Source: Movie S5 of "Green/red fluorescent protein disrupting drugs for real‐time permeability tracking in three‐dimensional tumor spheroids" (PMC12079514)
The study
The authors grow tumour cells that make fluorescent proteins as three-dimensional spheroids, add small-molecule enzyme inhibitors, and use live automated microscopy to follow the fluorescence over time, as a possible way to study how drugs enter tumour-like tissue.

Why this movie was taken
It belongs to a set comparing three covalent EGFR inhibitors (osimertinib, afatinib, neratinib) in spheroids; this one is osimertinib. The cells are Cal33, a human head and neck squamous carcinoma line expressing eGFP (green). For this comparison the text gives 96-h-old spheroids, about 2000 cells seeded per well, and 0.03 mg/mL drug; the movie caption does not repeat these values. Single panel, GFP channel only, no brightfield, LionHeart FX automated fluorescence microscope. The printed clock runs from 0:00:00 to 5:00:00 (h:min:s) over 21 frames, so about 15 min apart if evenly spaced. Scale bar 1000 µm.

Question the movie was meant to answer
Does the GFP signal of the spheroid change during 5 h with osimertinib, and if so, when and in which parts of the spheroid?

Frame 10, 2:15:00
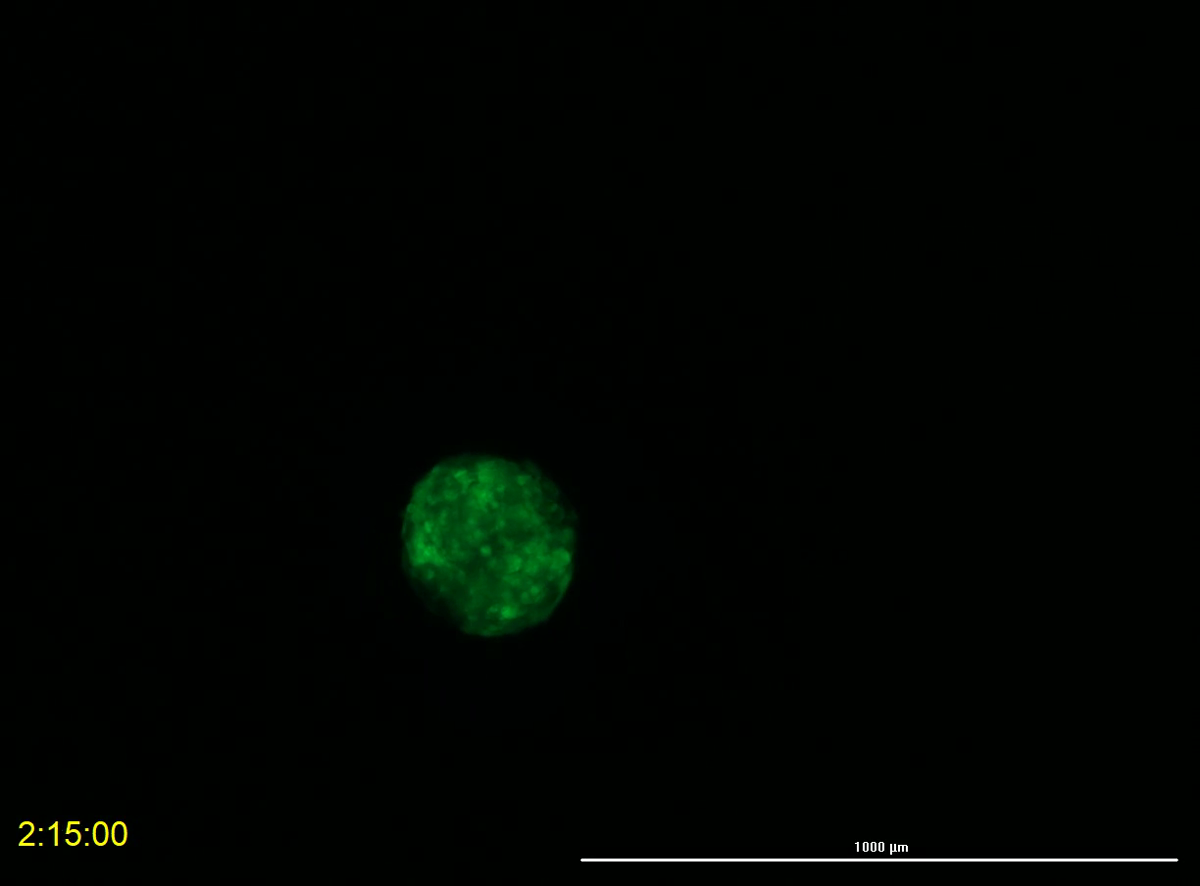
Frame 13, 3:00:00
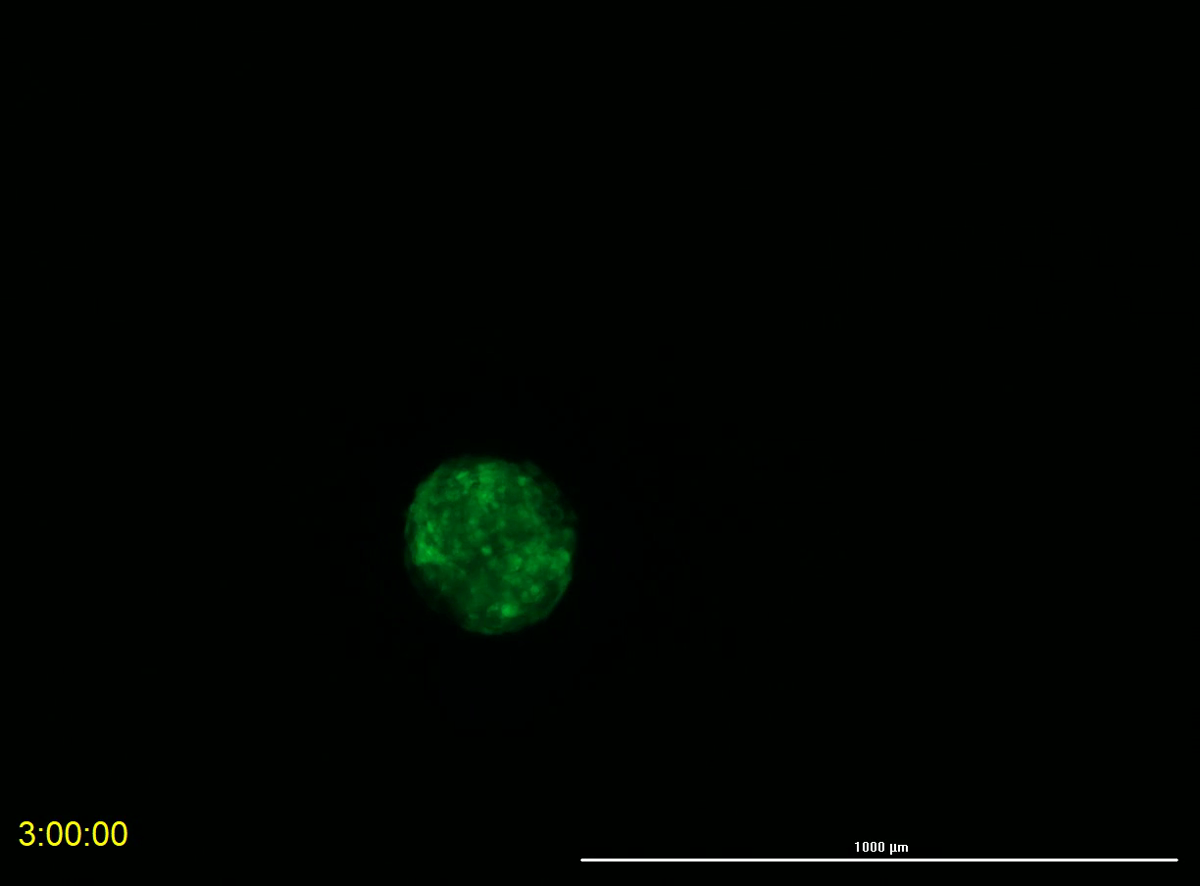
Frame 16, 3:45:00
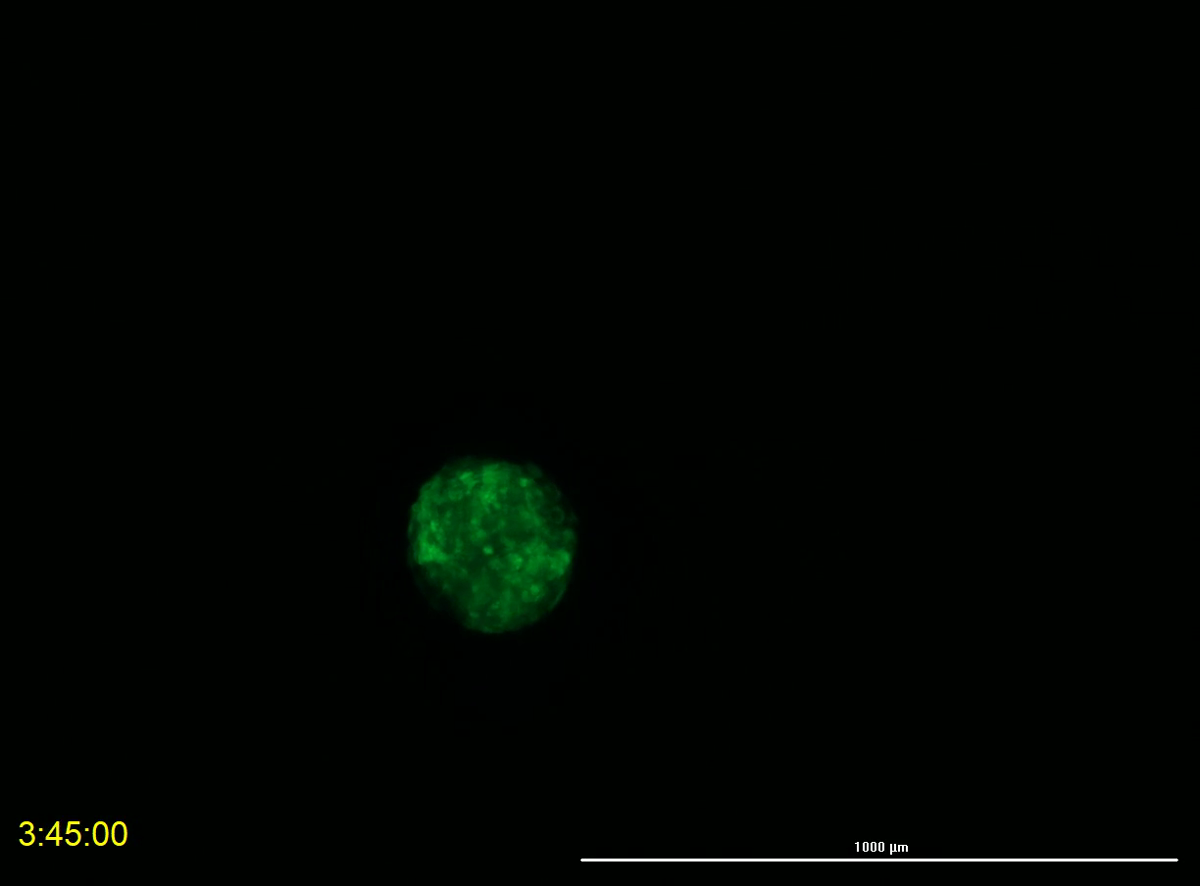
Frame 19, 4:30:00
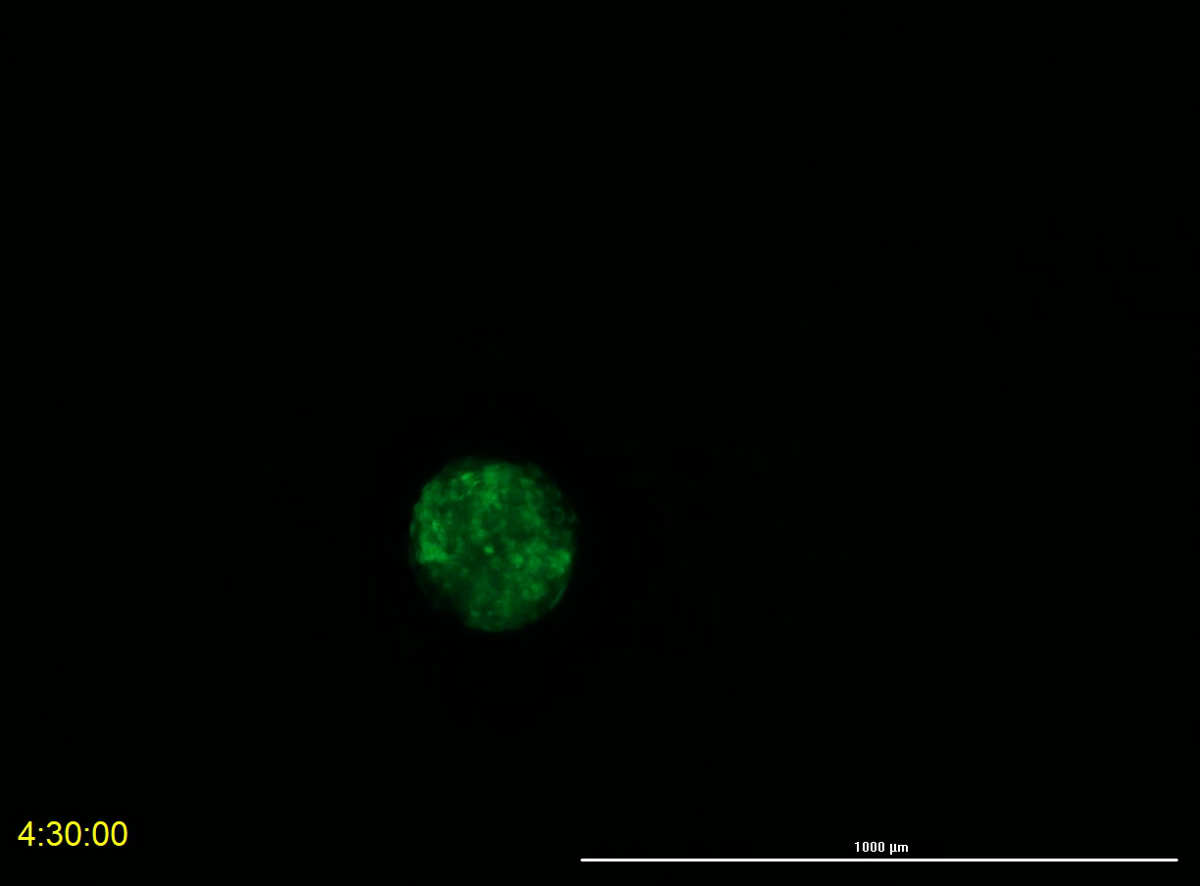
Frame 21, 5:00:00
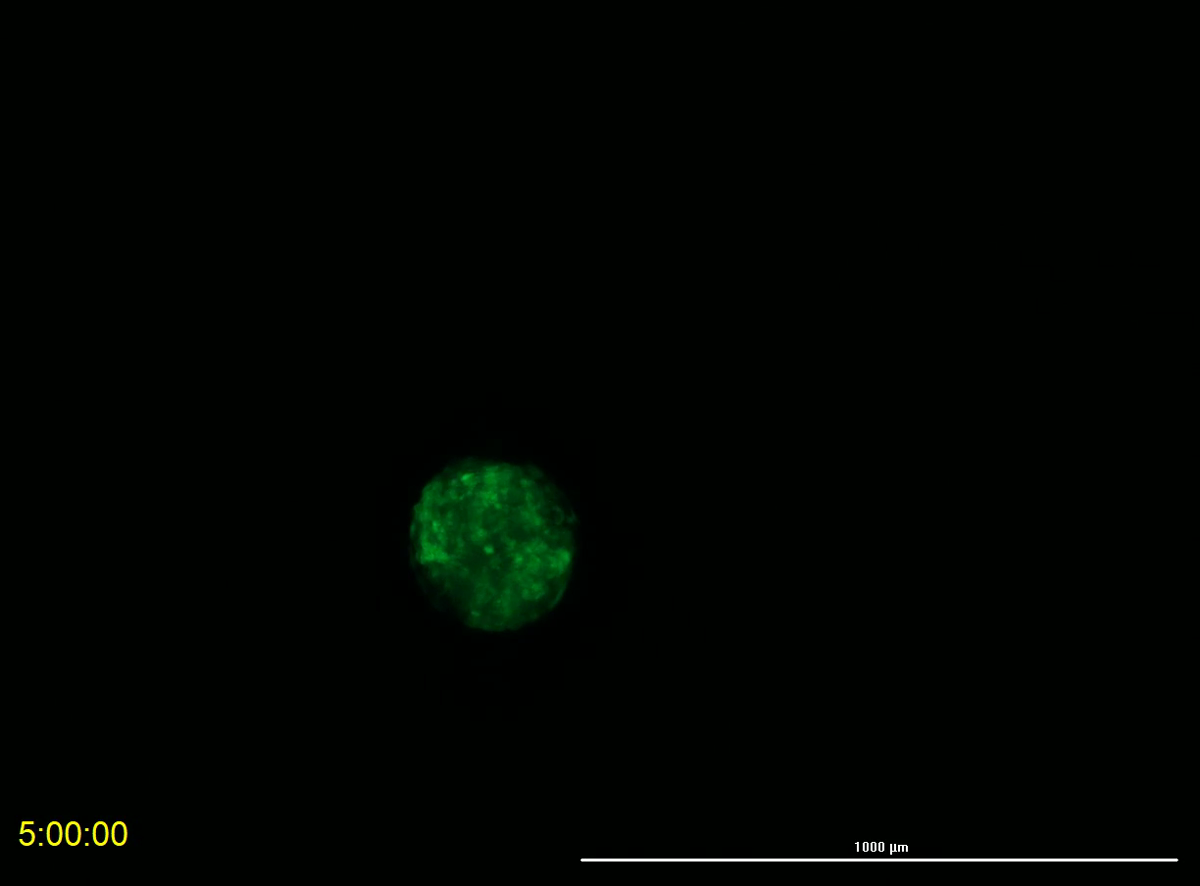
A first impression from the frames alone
Cells lose eGFP in single, unsynchronised steps, often to a lower level that then holds. Seen (measured in the notes): cells stay steady, fall by a quarter to a half within one 15-min interval, then hold; no matching rises occur. Established: membrane rupture can empty soluble GFP within minutes. Inference: each cell seems to cross a threshold at its own time, so the smooth total decline may be the sum of many all-or-none events. The remaining level may be haze from overlapping cells, or a real partial loss followed by membrane repair.

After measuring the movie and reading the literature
Some cells lose GFP abruptly, at different times
In one osimertinib-treated tumour spheroid, about 13 of 74 followed bright spots lost at least 15% of their green light within a single 15-minute interval, each at its own time, but these events were a small part of the total dimming and their cause was not tested.

No membrane dye, fast sectioned imaging or untreated movie is available, so why cells dim suddenly is untested, and all counts come from one spheroid.

What is seen. For two hours the whole spheroid dims diffusely: integrated GFP is 0.52 of its start by frame 10 and 0.41 at the end. Later the spheroid is nearly still and bright spots can be followed. Of 74 spots, 13 fall by at least 15% in a single 15-min interval, and none rises by even 10%. Counted by area, there are 49 cell-sized drops and one rise in frames 11-21, two to seven in each interval, so they are not synchronised.

The first description is too strong. Only 4 of 50 events fall by a quarter or more, and the typical raw fall is 16%. A flat level both before and after is met by 19 of 39 testable events, and by one of the four largest; several spots fall over two to four intervals; 55 of 74 spots show no step of 10%. A stricter detector keeps seven drops and no rises.

Controls. In the separately encoded S6, 11 of 13 clear steps have their largest drop in the same interval, though S6 itself is noisy. Injected sudden losses are found at 68 of 73 spots, slow ones at 10-13. Compression is therefore unlikely; small focus or shape effects remain possible for some events.

Interpretation. That some cells lose signal at their own times is supported. That the total decline is the sum of such events is not: they carry 18-23% of the loss after frame 10, roughly 4-5% of all loss, with hidden events uncounted. The remaining level is mostly haze, since 31 of 50 events end with almost no local contrast, but 17 of 50 keep some, so partial loss is not excluded. Asynchronous membrane failure is my best inference (about 55%), fitting the paper's viability data and its remark on integrity loss. Sudden quenching inside intact cells is the main rival.

Other movies do not repeat it cleanly. Afatinib has a few similar traces but 34 rises to 48 drops; neratinib fades as a front; the osimertinib co-culture is inconclusive.

The paper plots totals and radial means, with a speckled osimertinib spheroid in Fig 4a; supplementary images could not be opened. Abrupt GFP loss as a sign of rupture is already known, nearest in PMC8421388. What is left is a modest new case: a caution that late GFP decay may mix cell failure with drug arrival. One-minute imaging with propidium iodide would decide it.

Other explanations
1. Fast in-cell quenching of eGFP with an intact membrane (covalent attack, acidification, ATP collapse): about 20%. For: the paper's preferred mechanism is cysteine modification; some falls take 2-4 intervals. Against: neighbours stay nearly level at the step (ring ratio 0.94-1.0 in 13 of 16 shown, 0.86-0.88 in 3). A sudden pH collapse is not excluded.
2. Shrinkage, extrusion or movement out of focus: about 15%. For: the spheroid shrinks and sharpens slowly, frame 21 shifts focus slightly (5 of 50 events), residual flow is 1.1-1.4 px in frames 18-21. Against: 0 of 74 spots rise >=10%, and events occur in every interval from frame 11.
3. Compression hold-and-refresh: about 3%. Against: 11 of 13 clear steps fall in the same interval in S6.
4. Partial loss then membrane repair: about 7%. For: 17 of 50 keep local contrast. Against: 31 of 50 end at 3 or below; overlapping cells explain the rest equally well.
5. The total decline is the sum of all-or-none events: not shown. 48% of signal goes diffusely before frame 10, and detected events make 18-23% of later loss. Missed deep or blurred events cannot be counted.

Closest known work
Nearest opened: PMC8421388. It states that loss of fluorescence in live-imaged neurons indicates plasma-membrane rupture, and scores death by abrupt loss; it also warns that in zebrafish fluorescence loss lags death. Same kind of single-cell event; differs in cells, no spheroid, no EGFR inhibitor.
PMC6100089 (opened): GFP-A549, GFP loss attributed to leakage through perforated membrane; 2D, plate reader and flow, no time-lapse.
PMC12079514 (source, opened): same movie; totals and radial means only; suggests integrity loss.
PMC6294780 (opened by keyword): the passage returned concerns pyroptotic rupture and did not bear on step timing.
PMC8167089, PMC10987646 (not opened, search openings only): ferroptotic pores and NINJ1 rupture.
Seven searches returned no paper on stepwise GFP loss in inhibitor-treated spheroids. Left as new: only the asynchronous one-interval drops in this one Cal33 spheroid and their small share of the dimming.

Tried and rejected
Drift and deformation: steps remain after registration and flow. Focus: frame 21 excluded from the spot counts. Codec: unlikely from S6. Saturation: 0.3% of pixels in frame 1 only. Detector bias: injected steps and ramps. Strong edge bias: only mild. Automatic counts in S1, S3 and S9 give similar numbers of rises and are not used as support. My first draft called the observation fully confirmed and called S3 a repeat; the per-spot and flatness counts and the S3 rises made me withdraw both. Wrong crop; failed script; supplement image refused.

